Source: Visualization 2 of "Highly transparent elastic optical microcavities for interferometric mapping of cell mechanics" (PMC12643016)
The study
The authors build a soft optical microcavity from a high-refractive-index elastomer without a top gold layer, and use it for elastic resonator interference stress microscopy (ERISM), a label-free method that reads local cavity thickness from light interference and so maps how cells deform the surface beneath them.

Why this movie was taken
It is part of the long-term culture test. NIH-3t3 mouse fibroblasts were seeded on a microcavity (stiffness about 30-34 kPa, fibronectin-gelatin coating) and kept at 37°C and 5% CO2 on the microscope. Left: phase contrast, with a clock in hours. Right: ERISM displacement map of the same field; the colour bar runs from -100 to 100 (nm), yellow/white being upward and purple/black downward displacement, orange near zero. Recording starts 2 h after seeding (clock 0), with one measurement every 20 min for about 50 h. Scale bar 50 µm. No fluorescent marker is used.

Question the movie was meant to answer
How do the cells fare on this substrate over about two days, and what happens to the surface displacement over that time?

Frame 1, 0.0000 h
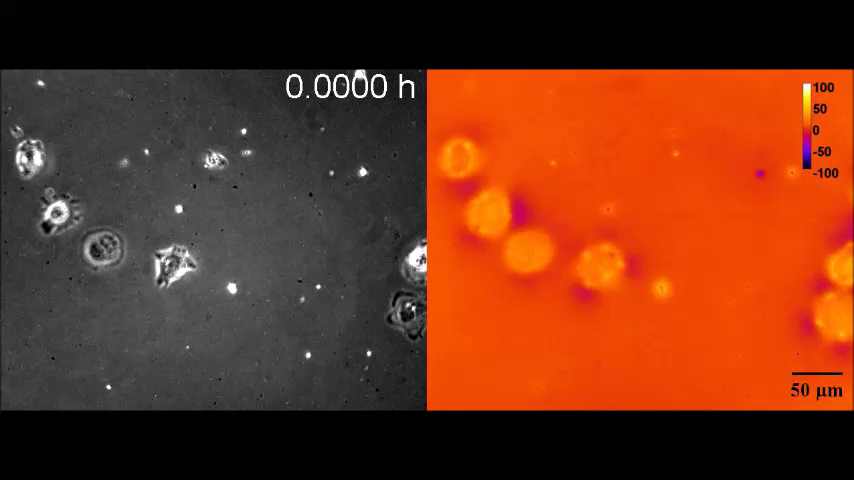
NIH-3T3 fibroblasts have settled on a soft elastic cavity and are starting to spread and pull on it. In fibroblasts generally, integrins bind fibronectin and cluster into adhesions. These couple to actin, and myosin II tension on that actin is passed to the substrate, then used to spread, polarise and crawl. The elastomer yields to these forces, so its local thickness reports mechanical activity without a label. The experiment asks whether the cells stay healthy and contractile here for two days.

Two hours after seeding, the cells are sparse and at different stages of spreading. Some remain round and compact, while one near the middle of the group has angular corners and one at the edge of the field extends flat, lobed margins. None has the elongated shape of a migrating fibroblast. The surface reads as raised beneath every attached cell, even a compact round one, with modest depressions just outside parts of the borders. Inward contraction probably bunches the nearly incompressible elastomer under the cell and thins it beyond the edge. In gold-coated ERISM cavities, however, contraction was reported to indent the surface beneath the body and raise it at the periphery (PMC8760330, PMC12159891). The sign here is therefore unsettled, and without a top gold layer the cell's own refractive index might add to the rise. The depressions are patchy, suggesting that traction is already uneven around the margin. A small, shrunken body leaves no imprint, so it is probably a poorly attached or dying cell.

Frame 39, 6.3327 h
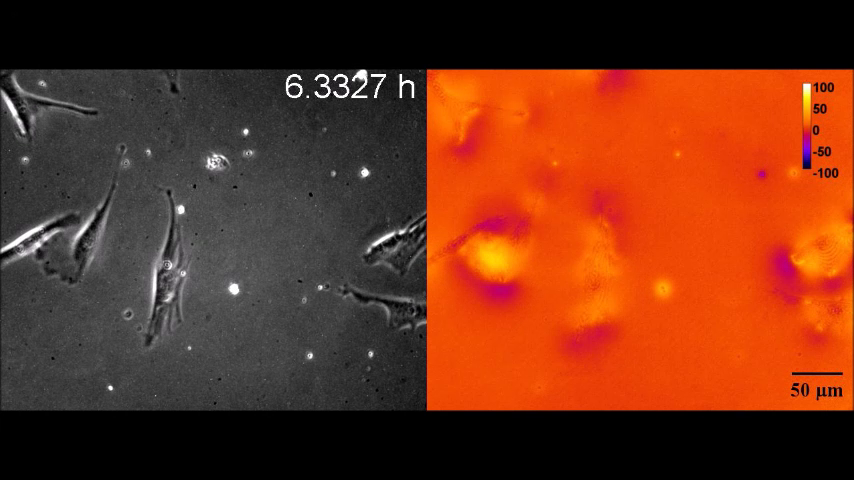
The fibroblasts have broken symmetry and become spindle-shaped or triangular crawling cells, mostly within the first two to four hours. Rac-driven actin protrusion at the ends and Rho–myosin contraction along the flanks probably produce this shape. Traction reorganises with it: the central cell's patchy border depressions become mainly a pair beyond its two ends, stronger at one, as expected if stress fibres pull end adhesions inward.

One neighbour appears to reverse polarity. It extends a broad lamella at 3 h and is dumbbell-shaped at 4 h; that end then thins into a long tail while a lamella opens at the opposite end. By 6.3 h this lamella meets the adjacent cell above the field's strongest rise, flanked by depressions, so contraction is probably focused there. At 4 h the surface dipped under its narrow shaft, so refractive index alone cannot explain the relief. The shrunken cell remains unchanged, supporting its being inactive.

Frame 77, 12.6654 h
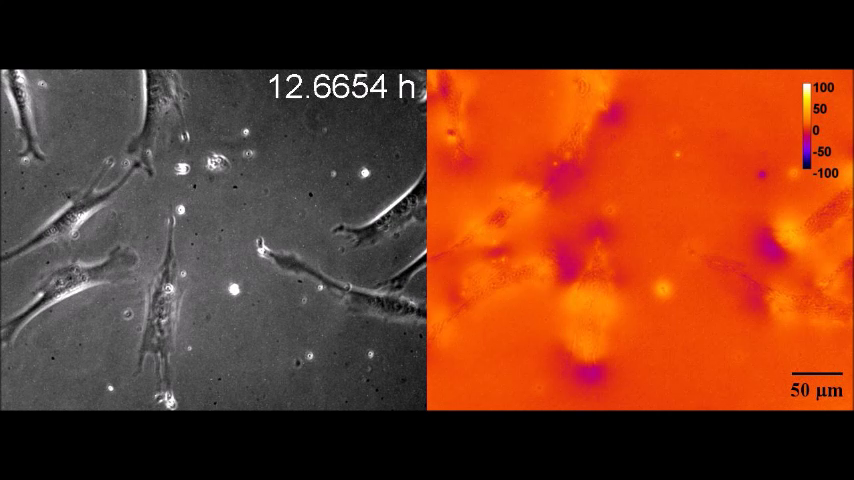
The fibroblasts are now actively crawling, and their traction moves with their adhesions. The polarity-reversing cell slides alongside its neighbour, and by 8.3 h its long tail has released. The strong focal rise has already given way to a broader, weaker one by 7.3 h, so the elastomer recovers as the load shifts. This cell later opens a lamella back toward the central cell, reversing again.

Its neighbour forks into two competing fronts by 10.3 h. By 12.7 h one branch has reached a cell descending from above while the other thins. A depression lies at their meeting point, so both ends are probably pulling there.

The central cell keeps depressions beyond both ends and barely moves, consistent with balanced opposing pulls. A cell opposite extends, shortens and re-extends a long process with almost no depression at its tip, probably a weakly anchored, exploratory protrusion. The spread cells show no rounding up or loss of traction, which suggests they remain healthy.

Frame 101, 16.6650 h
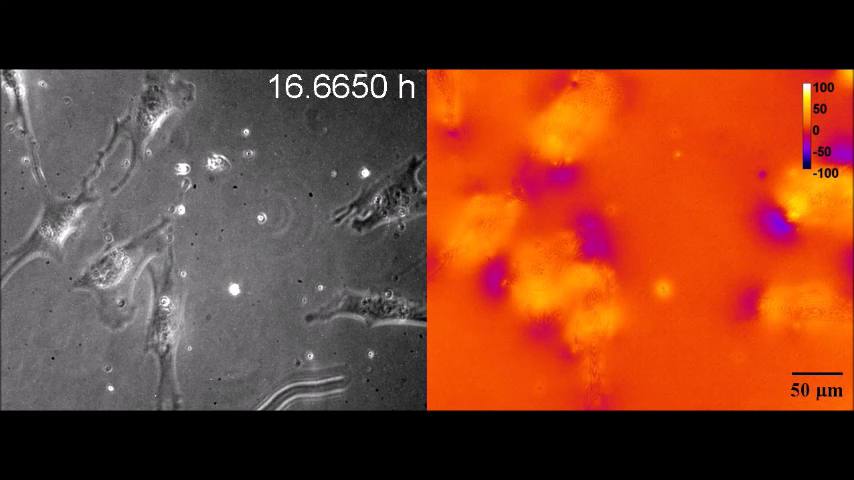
The fibroblasts are exchanging weak, exploratory protrusions for fewer, more heavily loaded ends. The cell opposite the central group draws in its long process between 14.0 and 14.7 h with little change in the surface beneath it, supporting the idea of weak anchorage. It then advances a shorter, broader front whose tip has a depression, so its adhesions now probably carry myosin tension. The cell above it shortens, ruffles and pulls harder, deepening its front depression.

The polarity-reversing cell pulls in its rear and becomes many-armed, thinly bridged to the upper cells. As its arm nears the central cell's upper end, a depression there deepens at 13.3 h to nearly 50 nm, eases within one interval, and is deep again from 14.3 to 16.3 h, so the adhesions between them probably slip and re-form. Another depression forms at its own rear. By 16.7 h the bridge has parted and the cell has moved against the central cell.

The central cell's lower depression peaks near 15.3 h, then largely disappears as that end lengthens into a thin process. Its end-to-end balance has broken, probably through slipping or remodelled adhesions. Traction persists in the other cells, so contractility is maintained.

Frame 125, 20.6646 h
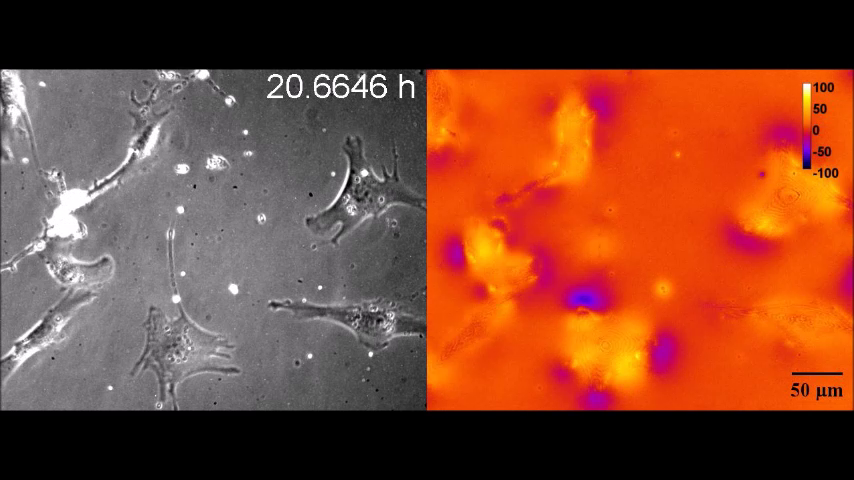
The fibroblasts are now dividing, and they drop their traction to do so. The polarity-reversing cell leaves the central cell, spreads toward its other neighbour, then balls up by 19.3 h on retraction fibres. By 20 h two daughters are spreading in its place. The cell above rounds up at the same time and probably divides too, one daughter staying near the edge of the field. Its relief has already weakened at 19.0 h, while it is still spread. By 20.7 h the neighbour between them is a bright double body, probably in mitosis.

In HeLa cells, falling CDK1 activity already shrinks adhesions and reorganises actin in G2, before rounding (PMC6122981); cortical actomyosin then stiffens the mitotic cell. Consistently, the surface is nearly flat under the rounded bodies, with a rise remaining at one still-spread foot. Daughters restore rises and border depressions within about 40 minutes, so this rounding reflects proliferation rather than death.

The central cell widens into a star. Its depression deepens at the base of its long process, not the tip, so load sits on adhesions near the body.

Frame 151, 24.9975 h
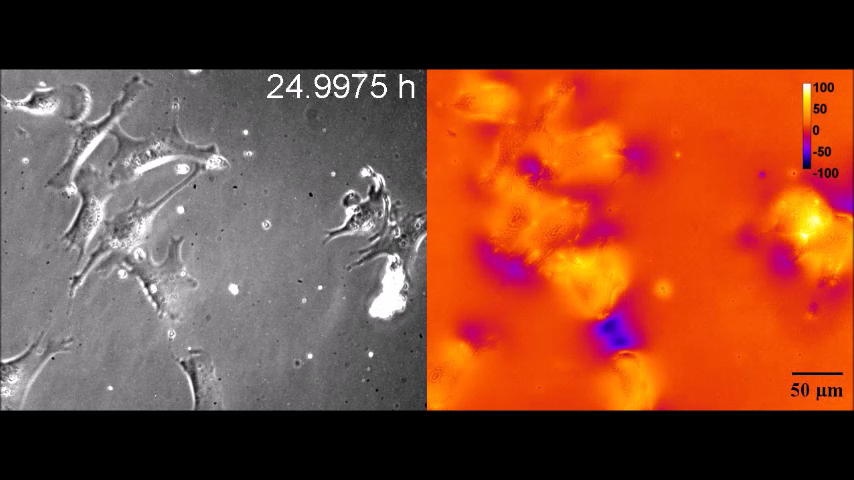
The division wave has spread to most of the fibroblasts, each releasing the elastomer and then loading it again. The bright double body has become separate spread cells by 21.3 h, supporting the mitosis reading. The upper of the two cells opposite the central group is nearly unloaded at 21.0 h while still star-shaped, its rise having fallen from about 45 to 15 nm in 20 minutes. It rounds up at 21.3 h over an almost flat surface, and two daughters are pulling by 22 h.

The central cell carries the deepest depression so far at 22.7 h, about 80 nm, probably because its load concentrates on a few remaining adhesions. By 23.0 h it is still spread but has lost most of that relief, and by 23.3 h it is round over a flat surface. Traction therefore collapses before the body rounds, which fits adhesion disassembly starting in G2 (PMC6122981). By 24.0 h its daughters raise the surface beneath themselves, with deep depressions at the cleavage site and beyond, and a thin strand still joins them at 24.3–24.7 h. The paired depression between them at 25.0 h suggests they haul in opposite directions, which in other cells helps break the midbody bridge.

The lower, formerly exploratory cell broadens, crawls to the newly divided pair, then rounds up by 25.0 h with little relief beneath, probably entering mitosis. Daughters near the central group now overlap, with depressions mainly along their outer margins. Repeated recovery argues that the cells remain healthy.

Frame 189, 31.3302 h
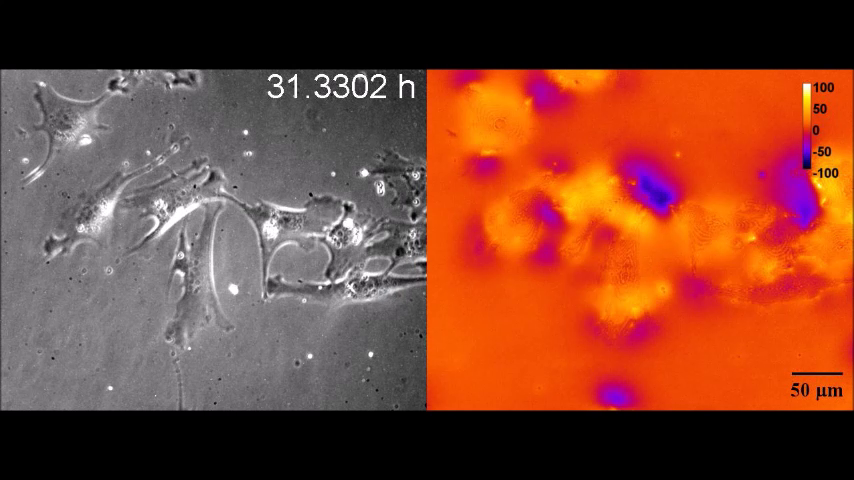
The fibroblasts have spread out again after division and are using their recovered traction to link the two groups. The cell that was round at 25.0 h is replaced by flat, ruffling cells by 26 h, supporting mitosis. The central cell's daughters move apart and their paired depression splits in two, consistent with the bridge having parted. One daughter then leaves the field, trailing a thin tail with a depression near it, so that tail probably still bears load.

In the central cell's place, where the other daughter has joined the group, a lower margin loads hard for under an hour: it carries a rise of about 95 nm and a depression of about 80 nm at 27.7–28 h. Both ease by 28.3 h and the load shifts along the margin, probably as adhesions slip or remodel.

A leader cell fans a lamella out of the group and stretches its rear. As it nears the opposite group, a depression builds in the gap between them from 28.7 h. The cells touch by 30.0 h, and this depression then fades by 30.7 h, so the new contact probably takes over some of the load from the elastomer. The chain's relief is shallow by 31.3 h, while a deep depression has sat at the leader's rear junction since 29.7 h, where cells probably pull in opposite directions. Adhesion and motility remain robust.

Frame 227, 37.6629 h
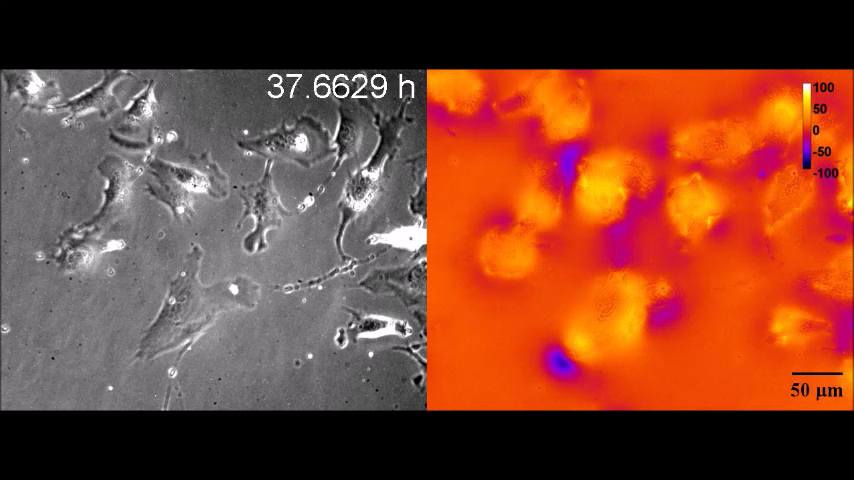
The fibroblasts have broken their chain and begun another round of division, so traction returns to individual cells. The link has parted by 32.0 h and the deep junction depression fades. The junction probably failed under opposing pulls, letting each side recoil. The cell left behind gathers itself up and at 32.7 h pulls one of the movie's deepest pits at its free flank, over 80 nm. Another, about 90 nm, builds at the edge of the opposite group at 34.0 h.

The separated leader is bright and retracted at 33.3 h over nearly flat elastomer, and by 34.3 h two bodies spread in its place. The cell left of it fans out with strong paired depressions at 33.3 h, loses most of its rise by 34.3 h and is round over a flat surface at 34.7 h. Three bodies, not two, spread there by 35.3 h, so two cells had overlapped or the division was abnormal. The spindle cell beyond rounds at 34.7–35.0 h and becomes two bodies, and a cell in the far corner rounds with its relief gone at 36.3 h. Both probably divide.

A neighbour's long processes become beaded strands with almost no relief, consistent with lost cytoskeletal tension. The lower cell instead frees itself from the group, and a depression builds beyond its far end, probably where its adhesions carry the load. Repeated recovery shows sustained contractility.

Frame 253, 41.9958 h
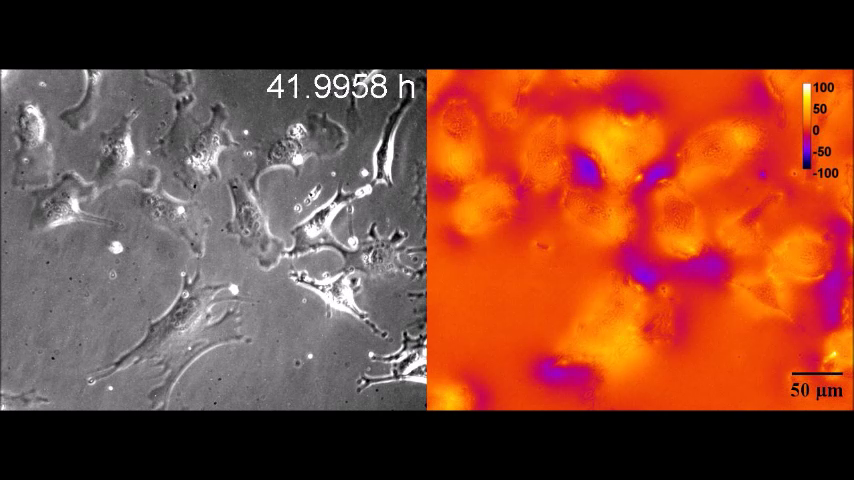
The fibroblasts are re-forming contacts, and their traction moves to shared boundaries. The isolated lower cell first shifts its load: its far-end depression fades while a deep one builds beside its opposite arm at 39.0–39.7 h. That arm thins and the depression weakens by 40.3 h, as a lamella opens along the flank; by 42.0 h the far end is loaded again. Adhesions probably take turns bearing myosin tension as they slip or remodel.

Near the opposite group, a cell rounds up over almost flat elastomer at 39.0 h and is replaced by two bodies by 39.7 h, probably daughters. The bright spindle cell below contracts to one compact body, then re-spreads without visibly dividing.

The beaded strand stays mechanically silent and is gone by 41.3 h, supporting lost tension. By 42.0 h a smooth process bridges toward the middle cell's lower end, above a new depression, so both sides probably pull there. Cells still divide, crawl and load the surface.

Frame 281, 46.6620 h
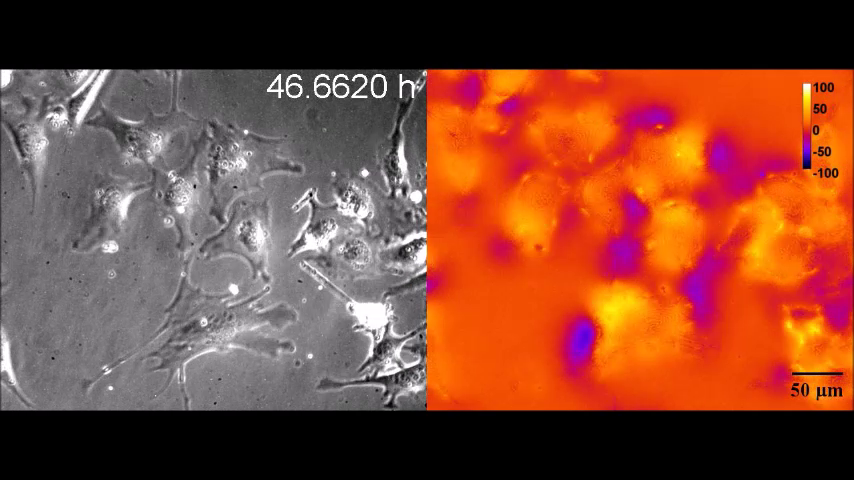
The fibroblasts are crowding into a more connected group, and traction keeps moving between their free ends and their contacts. In the upper group a pit of about 75 nm peaks at 42.7–43.0 h where the upper cells meet the one below, then relaxes by 43.3 h as the cells shift, probably because both sides hauled on a shared boundary. At 44.7–45.3 h a spindle-shaped cell of the cluster near the edge stretches a process onto the lower cell's upper flank. A depression deepens near this contact and peaks at 45.7 h, just as the process begins to shorten, so the two probably haul against each other until it lets go. By 46.3 h they are clearly separate, and the depression is broader and weaker at 46.7 h.

The lower cell meanwhile opens a broad lamella toward that side. Its opposite tail stays extended, but the depression there moves inward to the edge of the body, suggesting that adhesions near the tail's base now carry most of the myosin load. The cluster's cells pack together over a merged rise.

The bright spindle cell keeps lengthening and balling up without visible daughters. Mitosis is usually briefer, so it is probably poorly attached or stressed. Its neighbours still spread and pull strongly, so any decline looks local to that cell.

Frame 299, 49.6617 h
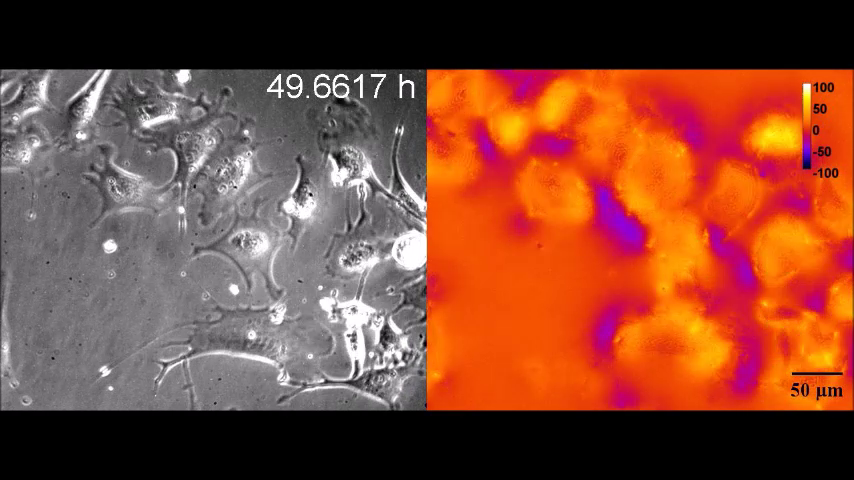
The fibroblasts are loosening the packed cluster and probably still dividing at about 50 h. The bright spindle cell becomes a smooth sphere over nearly flat elastomer at 47.7–48.0 h and a two-lobed body at 48.3–48.7 h. It then spreads into blebbing lobes, and by 49.7 h two bodies, each with its own granular centre, lie one above the other. This sequence and its timing now favour mitosis over the poor attachment or stress I suggested earlier, although its blebbing leaves stress possible. A neighbour at the edge also retracts into a sphere by 48.7 h and stays round, so its fate is open.

The cluster's spindle-shaped cell reaches the middle cell again, with a depression near its upper end at 47.7–48.0 h, then shortens and detaches. The cell above it drives a ruffled lamella outward, and a strong rise builds there by 49.7 h.

The lower cell's deep depression beside its tail gives way to shallower ones on both flanks, while its margin bows inward between anchored corners. Its adhesions probably share myosin tension more evenly. Contractility persists to the end, continually redistributed.

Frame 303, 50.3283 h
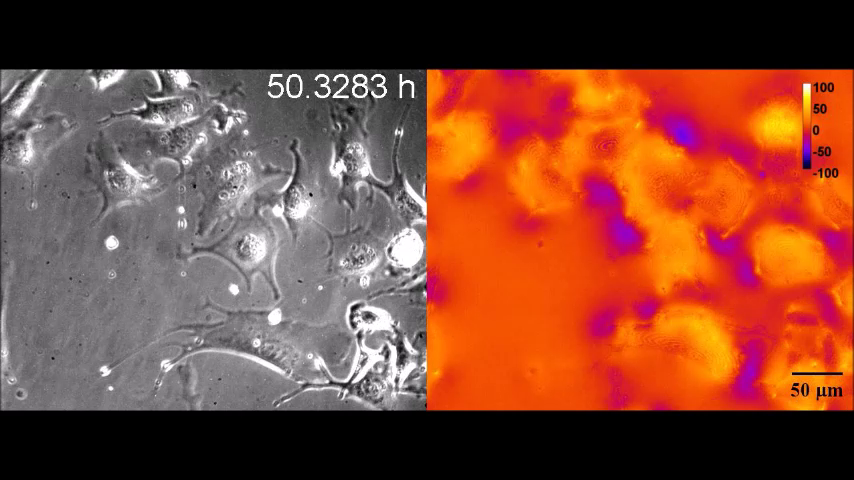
The fibroblasts are still shifting load between adhesions at the end of recording, about 52 h after seeding. The deep depression along the group's free margin weakens and splits in two by 50.3 h, one part near the middle cell's outstretched arm, so its traction is probably being divided among separate adhesions. The lower cell's rise skews away from its tail while the depression on the tail side shrinks into smaller spots. At the group's top, the spindle cell withdraws and the focal rise beneath it disappears.

Of the two bodies left by the bright spindle cell, the upper balls up again by 50.0 h, still tethered to its neighbour, then flattens by 50.3 h with the tether lost. The lower stays spread below it. Two separate bodies still fit a division, but rounding again so soon is unusual, so a stressed or poorly attached daughter is possible. The neighbour's rise becomes smoother and fuller, perhaps as it recoils. The edge sphere has stayed round for over 1.5 h, suggesting delayed mitosis or decline. Most neighbours remain spread and contractile, supporting culture compatibility.

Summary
NIH-3T3 fibroblasts grip the coated elastomer through adhesions and pull on it with actomyosin. The surface rises beneath the cells and dips outside loaded edges. At clock 0, 2 h after seeding, mostly compact cells have modest rises and patchy border depressions. By 6.3 h they are polarised, with traction focused at opposite ends. Until about 17 h they crawl, reverse and release tails, and the relief follows as adhesions probably slip, remodel and re-form. From 19 to 25 h most cells round up, nearly flatten the surface and are replaced by spreading daughters that pull again. In the clearest cases traction collapses about 20 minutes before rounding, while the cell is still spread. Cells from the two groups touch by 30.0 h, form a chain with a deep depression at the leader's rear junction, and part by 32.0 h. More divisions probably follow at 33–36 h and 39–40 h. From 42 to 50.3 h the cells form looser, shifting groups, with depressions gathered along free margins and between neighbours. Load keeps moving between adhesions to the end.

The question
The fibroblasts fare well: they spread, migrate, divide and still pull after 50.3 h. Displacement is modest at 0 h, with rises near 30 nm and depressions near 25 nm, and stronger by 16 h (about 60 and 45 nm). The extremes come in brief local peaks between 22.7 and 34 h, with rises up to about 95 nm and depressions of 80–90 nm at 22.7, 27.7, 32.7 and 34.0 h. By 50.3 h peaks are milder, but clearly raised surface has grown from about 6% to 21% of the field and clearly depressed surface from under 1% to about 10%, as cells accumulate by division and immigration. Cell-free elastomer stays near zero throughout. Relief fades and returns as cells round up and re-spread.

The movie answers this clearly for survival and continued activity, but partly for health and force. It has no viability marker, control substrate or stress values. Contraction in gold-coated ERISM cavities was reported with the opposite pattern, indented beneath the body and raised at the periphery (PMC8760330, PMC12159891), so the sign of the relief needs care and refractive index may contribute. It cannot be the whole signal, because the relief vanishes under cells that are still spread. A three-body division-like event at 35 h, an unstable bright cell and a persistently round cell late on leave local decline possible.

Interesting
1. Division is clustered: about six cells round up at 19–25 h, and at least five more, from a larger population, at 33–40 h. The companion field recorded the same way has few roundings at 19–25 h and more at 30–39 h, so synchrony from seeding alone is unlikely. Shared lineage, mitotic neighbours unloading each other, or chance in a small field could explain it. The clustering here is fairly clear, its cause uncertain. A FUCCI reporter, lineage tracking over many fields and synchronised versus unsynchronised seeding would test this.

2. Extended processes differ mechanically. Some carry load at the tip, others near the body (20.7, 46.7 h), and beaded strands are almost silent. This could reflect adhesion maturity or lost cytoskeletal tension. The differences are moderately sure, the mechanism speculative. Paxillin and actin reporters imaged with ERISM, plus myosin inhibition, would test it.

3. A depression between the two groups builds as they approach, peaks at 30.0 h and halves by 30.7 h once they touch, while the chain's relief stays shallow beside a deep junction depression. Parting is followed by deep pits at separate cells. Cells may pass tension to each other, bypassing the substrate. This is tentative, because weak contraction would look similar. Laser-cutting the bridge, N-cadherin blocking and stress reconstruction would distinguish these.

